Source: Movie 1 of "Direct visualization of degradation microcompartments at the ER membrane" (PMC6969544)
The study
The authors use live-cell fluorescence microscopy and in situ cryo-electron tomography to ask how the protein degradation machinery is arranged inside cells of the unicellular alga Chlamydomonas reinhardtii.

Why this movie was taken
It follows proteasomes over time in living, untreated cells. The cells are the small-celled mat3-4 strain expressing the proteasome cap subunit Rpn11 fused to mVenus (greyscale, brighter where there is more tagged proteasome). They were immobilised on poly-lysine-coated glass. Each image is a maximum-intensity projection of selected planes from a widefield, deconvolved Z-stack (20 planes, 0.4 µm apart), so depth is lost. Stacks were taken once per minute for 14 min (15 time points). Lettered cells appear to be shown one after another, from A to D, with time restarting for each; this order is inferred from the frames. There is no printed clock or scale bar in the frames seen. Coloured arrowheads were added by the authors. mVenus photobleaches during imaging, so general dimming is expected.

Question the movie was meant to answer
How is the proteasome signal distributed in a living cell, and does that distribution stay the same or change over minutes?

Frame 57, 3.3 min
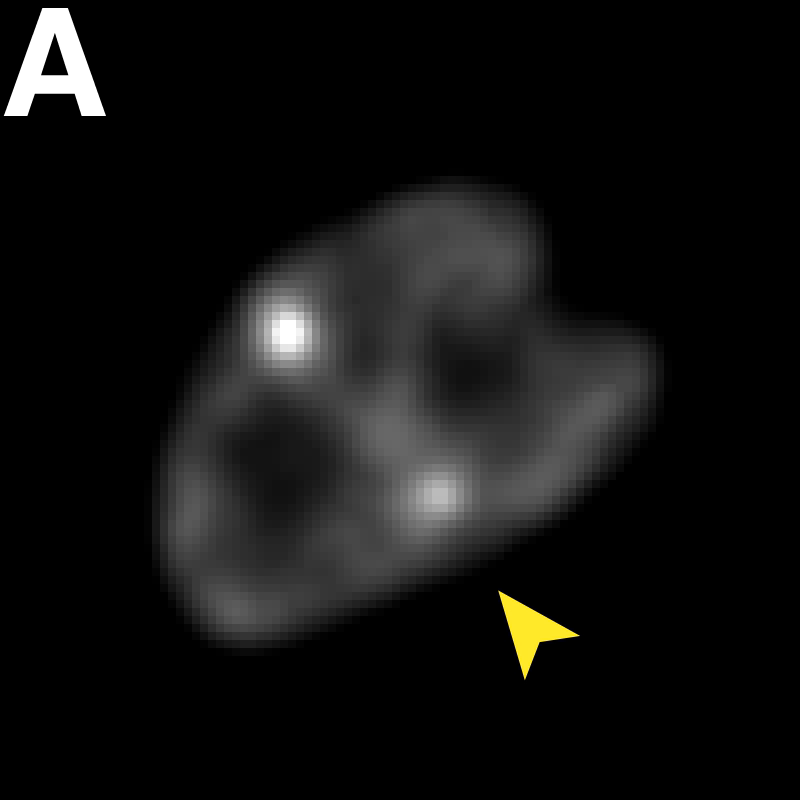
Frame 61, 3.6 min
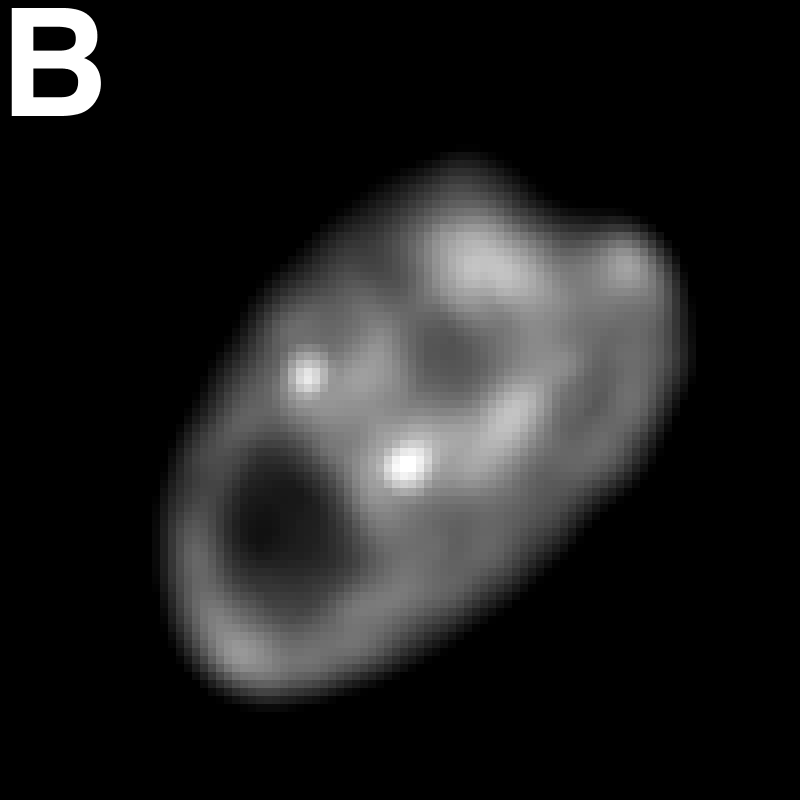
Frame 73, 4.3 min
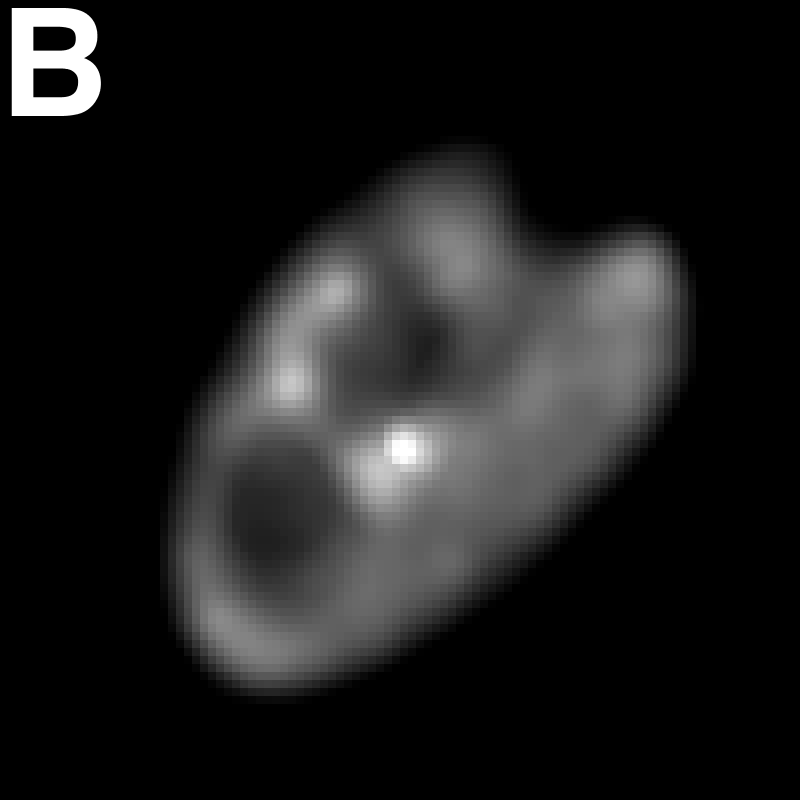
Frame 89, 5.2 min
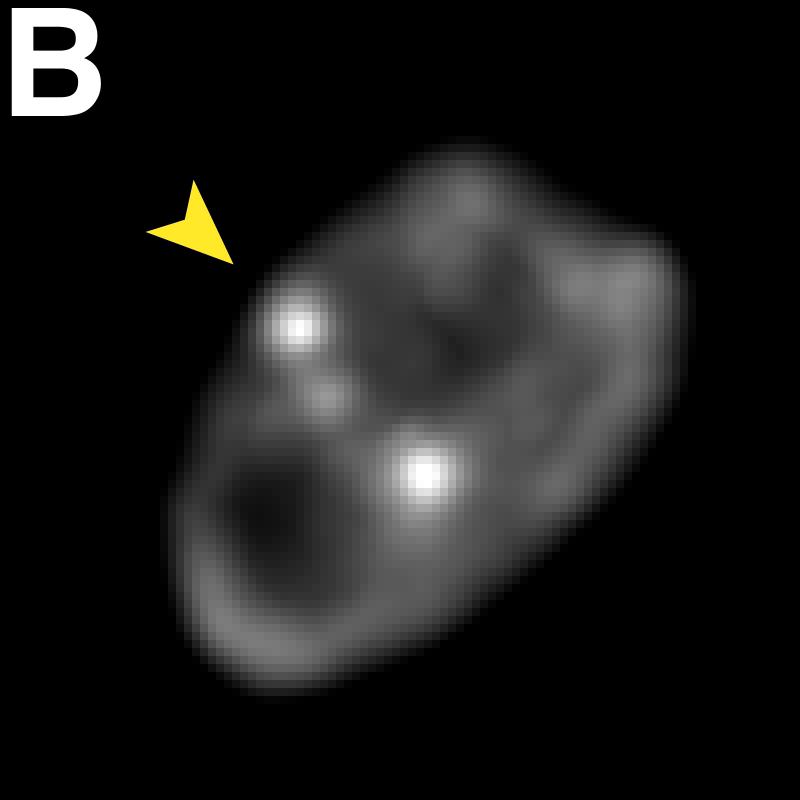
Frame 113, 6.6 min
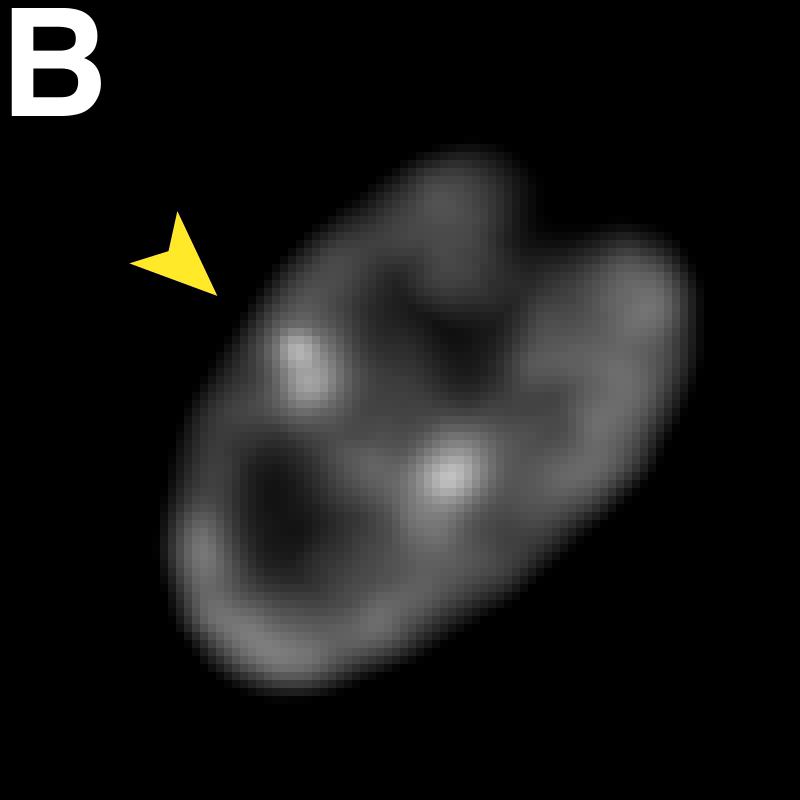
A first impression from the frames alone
Foci in one cell tend to brighten and dim in opposite directions. Seen: in A the first focus drops as the second becomes compact. In B the perinuclear focus is weak when the arrowed one is bright (4.7 and first 5.2 min), strong as the arrowed one dims (5.6), and weak again when the arrowed one peaks (6.3). In D the peripheral focus fades at 11.6-12.0 while the opposite focus is largest, and the fused focus is bright as that opposite focus dims. It is not strict: both B foci are bright at frame 89. Inference: clusters may compete for a limited mobile pool, as in ripening between condensates. Rocking of the cell could also move foci on opposite flanks through focus in antiphase.

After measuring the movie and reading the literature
Do proteasome clusters trade brightness? Only one cell
In one of six algal cells measured, two bright proteasome clusters clearly rose and fell in opposite directions over minutes, while in the other five cells this was absent, dependent on how it was measured, or reversed.

The needed tests of exchange, 3D-integrated signal and bleaching one focus, cannot be run on these projected, clipped movies, and my tests for rocking were inconclusive. What follows concerns 2D brightness only.

The alga's proteasomes gather in cytosolic foci, and the first reader proposed that foci in one cell brighten and dim oppositely, perhaps competing for a shared supply. Each cell is 15 one-minute images. I tracked foci semi-manually, integrated each above local background and corrected for bleaching.

Opposition is robust in 1 of 6 testable cells. In D the bottom focus grows while the top fades, then the pattern reverses: r = -0.83, below all 78 pairs drawn from different cells, p about 0.006 corrected for eight pairs. It precedes fusion in nearly all, but not every, measurement. In A the relation runs from -0.67 to +0.60 with measuring circle, and one focus is clipped at the display maximum. In B the cited frames are real, but the whole series gives -0.11.

One result favours the reader: by peak height the three claimed pairs average -0.45 to -0.52 (p = 0.011 to 0.005), with A at -0.80 after normalisation. These pairs were picked because they looked opposed, minute-to-minute changes are not significant, and A's clipped peak can follow the bleaching divisor (inference). Across all eight pairs the peak-height mean is -0.07 and the integrated mean +0.04, neither different from unrelated cells; without D the integrated mean is +0.17.

Movie 2, same strain and imaging, does not repeat it: 0 of 4 pairs are clearly opposed and 2 of 4 rise and fall together (+0.63, +0.90).

A limited pool is therefore unsupported as a rule. In D, a third focus appears at 8 min and the normalised total jumps from 9.6 to 14.4 without matching loss from the other two, which argues against a fixed amount shared among foci, though not against an unmeasured reservoir. Tilt or depth change, late fusion and chance assembly remain open for D.

The paper prints these frames in Figs. S3 and S4 and reports assembly, migration and fusion. The text read and Figs. 1 and S14 do not plot focus intensity over time or discuss competition. Anticorrelated clusters sharing a limiting component are known for Cdc42; I found no such measurement for proteasome foci.

Verdict: a single-cell trend of unknown cause, over-generalised.

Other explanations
(1) Exchange through a limited shared pool or ripening: about 7% as a general rule, about 20% as a contribution in D. For: D r=-0.83, variance of the sum 0.18 of the summed variances. Against: D's normalised total jumps 9.6 to 14.4 when a third focus appears at 8 min, without matching loss from the other two; 2 of 4 Movie 2 pairs co-vary. The decisive test (3D integral, bleaching one focus) cannot be run here.
(2) Rocking, tilt or depth moving foci in antiphase: about 35% as main cause in D. For: cell outline and nuclear ring change between minutes; the projection covers only 'Z-slices containing puncta'. Against, weakly: 20 planes at 0.4 um and hardware autofocus; outline angle and area correlate only 0.27 and 0.31 with the bottom-top difference. Nuclear-hole tests are inconclusive because tracking jumped.
(3) Fusion and track identity: D 'top' absorbs the new focus at about 11 min while 'bottom' fades. Likely adds to the late part (about 50%), but r is still -0.66 at 0-10 min.
(4) Clipping and bleach divisor: probably explains much of A's peak-height value (-0.80 normalised, -0.56 raw, -0.12 by integral); cannot by itself make D's pattern.

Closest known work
Nearest opened for the signature: PMC7464287, which models and cites anticorrelated fluctuations and oscillations of Cdc42 between fission-yeast tips through a limiting component; different molecule and mechanism. Nearest opened for the structure: PMC11920827, yeast proteasome condensates shrinking with repeated contact and release at the nuclear envelope; not pair competition. PMC6969544 (opened) is the source: same foci, assembly and fusion, no coupling analysis. PMC9246132 (abstract only): theory of organelles competing for a limiting pool. PMC7360362, PMC13643503 (abstracts only): condensate size control. What is left as new: only an unexplained opposed trend in one cell; I found no measurement of brightness correlation between proteasome foci in these searches.

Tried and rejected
Clip-masked Gaussian fits: hit bounds or unstable. Nuclear-hole rocking proxy, free and constrained: tracker jumped both times. Peak height: significant for the three claimed pairs but clipped and chosen post hoc. Power estimate used white-noise series, not synthetic images, so it is optimistic: 74% at rho -0.3, 99% at -0.5. Main C: one clear focus, not testable. Movie 2 A, D, E: foci close, merging or mixed with the nuclear ring, not paired. Some Movie 2 C 'left' positions were set by hand with no detected peak, so that pair is weak.

